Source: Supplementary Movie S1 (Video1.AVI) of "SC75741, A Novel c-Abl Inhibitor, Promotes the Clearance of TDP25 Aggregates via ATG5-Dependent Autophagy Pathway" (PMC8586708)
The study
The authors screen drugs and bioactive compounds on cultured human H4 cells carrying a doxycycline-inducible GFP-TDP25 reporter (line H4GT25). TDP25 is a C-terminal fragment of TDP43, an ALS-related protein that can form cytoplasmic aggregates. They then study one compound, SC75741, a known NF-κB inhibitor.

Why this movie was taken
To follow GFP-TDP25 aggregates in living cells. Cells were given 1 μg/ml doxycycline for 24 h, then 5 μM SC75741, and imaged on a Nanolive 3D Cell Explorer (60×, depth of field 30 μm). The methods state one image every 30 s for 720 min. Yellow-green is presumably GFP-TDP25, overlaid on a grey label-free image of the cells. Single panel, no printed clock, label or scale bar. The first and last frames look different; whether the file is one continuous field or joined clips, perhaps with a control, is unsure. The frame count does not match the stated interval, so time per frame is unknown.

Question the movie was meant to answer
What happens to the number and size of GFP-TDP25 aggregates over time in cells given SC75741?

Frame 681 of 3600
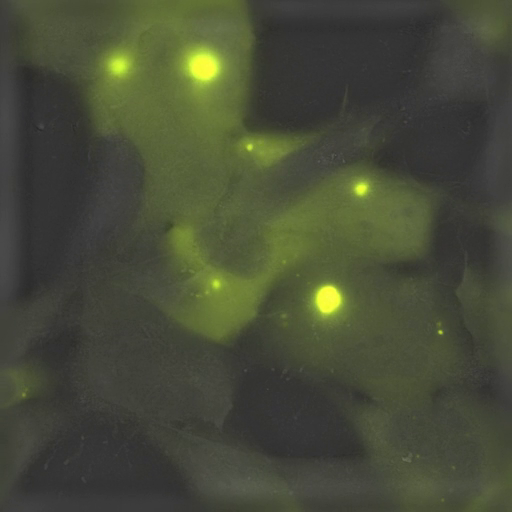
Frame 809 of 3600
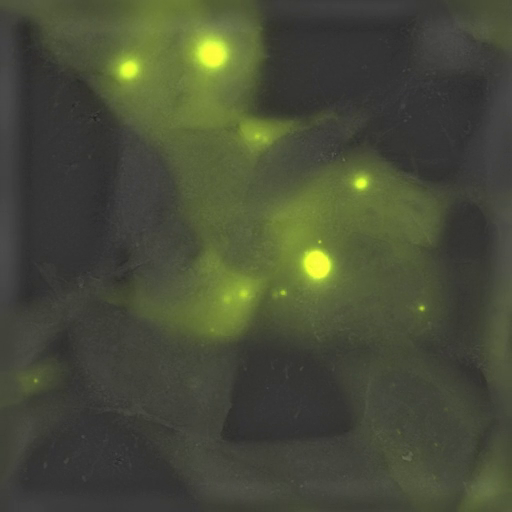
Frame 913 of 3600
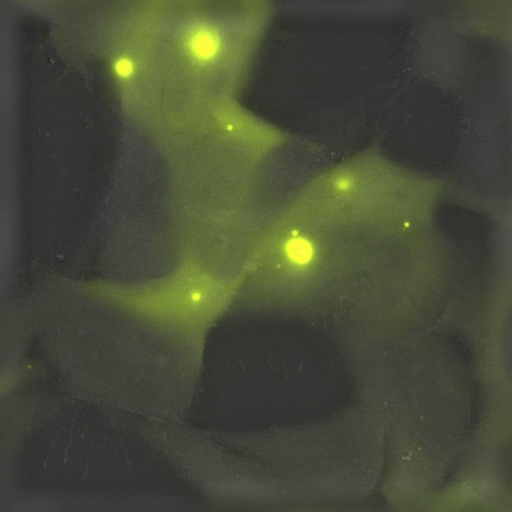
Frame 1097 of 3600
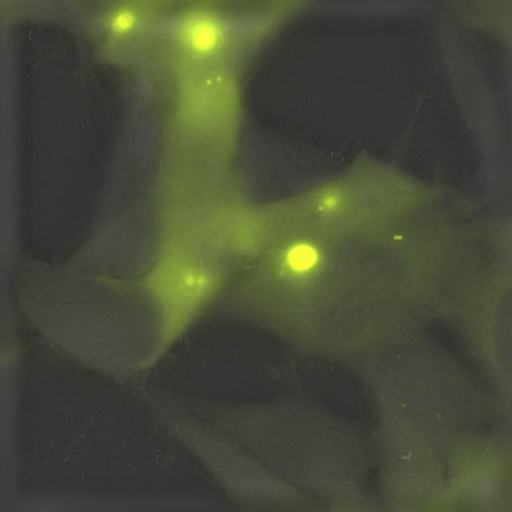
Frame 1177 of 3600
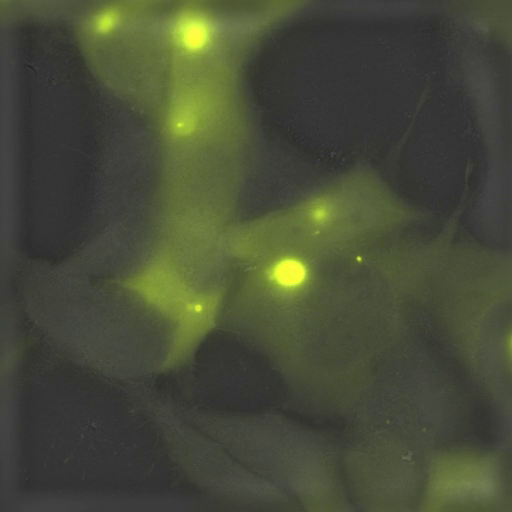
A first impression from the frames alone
One tracked GFP-TDP25 inclusion persists and enlarges under SC75741 while visible small puncta become scarce. Seen: this inclusion never disappears and is visibly wider from about 2464 on than at 1-681; earlier notes put the final area at roughly 1.5 times the start after allowing for brighter surroundings. Few visible puncta are available to add to it, and the one that reaches it often leaves again. Inference: it may be fed by diffuse protein or sub-resolution oligomers, so a compound could lower puncta counts without clearing the main deposit. Caveats: the core is saturated, only one plane is seen, and the cell thickens and rounds late, which widens glare.

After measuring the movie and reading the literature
One TDP25 clump persists; its growth is unproved
In one cell given a drug said to shrink TDP25 clumps, one big clump never disappears and its overexposed image gets wider, but saturation and changing focus mean the movie cannot show real growth, and of the other four bright clumps none widened throughout.

The test that would settle this, an unsaturated z-stack with a vehicle arm, does not exist in the paper. What follows concerns one inclusion in one cell.

SC75741 is presented as clearing TDP25 aggregates. In the movie meant to show it, the lower cell's large inclusion does not go away. I followed it through one unspliced field. Its footprint above G=240 grows from 416 to 765 px, and its radius at G=200 from 12.75 to 18.5 px, starting well before the frame the first reader named. Of five bright inclusions at the start, it is the only one that widens throughout. One other stays in view to the end, and it dims. The rest leave or sit at the border with footprints that wax and wane; none was seen to vanish in view.

Does the inclusion hold more TDP25? Its core is clipped in every frame, the surrounding cytoplasm brightens from 76 to 124, its edge softens, and a static mark and label-free texture lose sharpness, so focus moved. Brighter surroundings plus the blur seen in puncta predict a late radius near 14.5 px, against 18.4 observed, and fits with blur fixed grow from about 12 to 17 px. Against that, if the source was compact from the start, nearly unchanged fluorescence (gain 0.99-1.1) with 6-9 px of extra blur fits the later profiles, and with free blur sizes from 8 to 16 px fit almost equally. I put real gain at 40%.

The loss of puncta is weaker than it looks. Detections fall from 72 to 2, and sharp injected dots are still recovered. But dim dots blurred to the late width are recovered only 4-16% of the time, so clearance cannot be separated from loss of focus, fusion or cells leaving.

Feeding by diffuse protein is untested. The outline shows seven contact episodes; of two sequences viewed closely, one ends as a bump and in one a dot moves away.

The paper says number and size fall, citing this movie. Figure S1B shows treated cells with single compact deposits, and S1C plots about one aggregate per cell against 4.3; only number is plotted. Figures 2A, 4G and S1H go against a general claim that large or insoluble TDP25 resists the drug. Gel-like exchange and the need to break up large aggregates make persistence unsurprising. What remains new is one inclusion's clipped time course, which does not illustrate the size claim and does not refute it.

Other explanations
1. Defocus plus brighter cytoplasm, inclusion constant (60%). For: checks and the constant-flux fits in 29. Against: it needs 6-9 px of extra blur where nearby puncta show about 2 px; a thick deposit at another depth could differ.
2. Growth from the diffuse pool (20%). For: no washout is stated for the movie; published exchange. Against: no unsaturated signal, and no flux gain in the small right inclusion.
3. Growth by fusion of puncta (15%). For: contacts at 720-1300 and a bump at 2299-2359 followed by a radius step of about 1 px near 2400. Against: one dot moves away at 3289-3439; single-plane contact may be overlap.
4. Flattening or rotation (5%). Untested.
5. Global gain change: unlikely. Field percentiles do not scale together; the small right inclusion's flux does not rise.
For the puncta: clearance, loss of focus, fusion and exit of cells all remain open.

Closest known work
Nearest: PMC8586708 (source, opened): same cells and drug, single residual deposits in S1B; no tracking. Left as new: only a time course of one inclusion's clipped footprint.
PMC9171420 (opened, passages): gel-like GFP-TDP25 inclusions, about 21-25% FRAP recovery, so exchange is plausible; no drug or growth curve.
PMC4725827 (opened, passages): time-lapse of TDP43 fragments and FRAP of GFP-TDP25 inclusions; no SC75741.
PMC6098007 (opened, passages): small and big TDP25 aggregates counted separately under BAG1, BAG3 or HSPB8; fixed endpoints; both classes affected in several conditions.
PMC13286942 (opened, passages): review in which large aggregates need remodelling before autophagy, so persistence is expected.
PMC6749095 (abstract only): huntingtin inclusion as dynamic gel-like compartment in yeast.
No paper found tracking one TDP25 inclusion under SC75741, in a limited open-access search.

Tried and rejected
Label-free ring as an independent size measure: it stays 1-2 px inside the clip contour, a saturation-edge artefact. Red channel: also 245-254 in the core. First tracks of other inclusions jumped deposits late; replaced by stricter tracks. Flux of the small right inclusion as an unsaturated control: swings 18,000-30,000 with focus, so it neither proves nor excludes clearance. Free-blur fits cannot give size. Puncta count as clearance: blurred dim dots are missed.

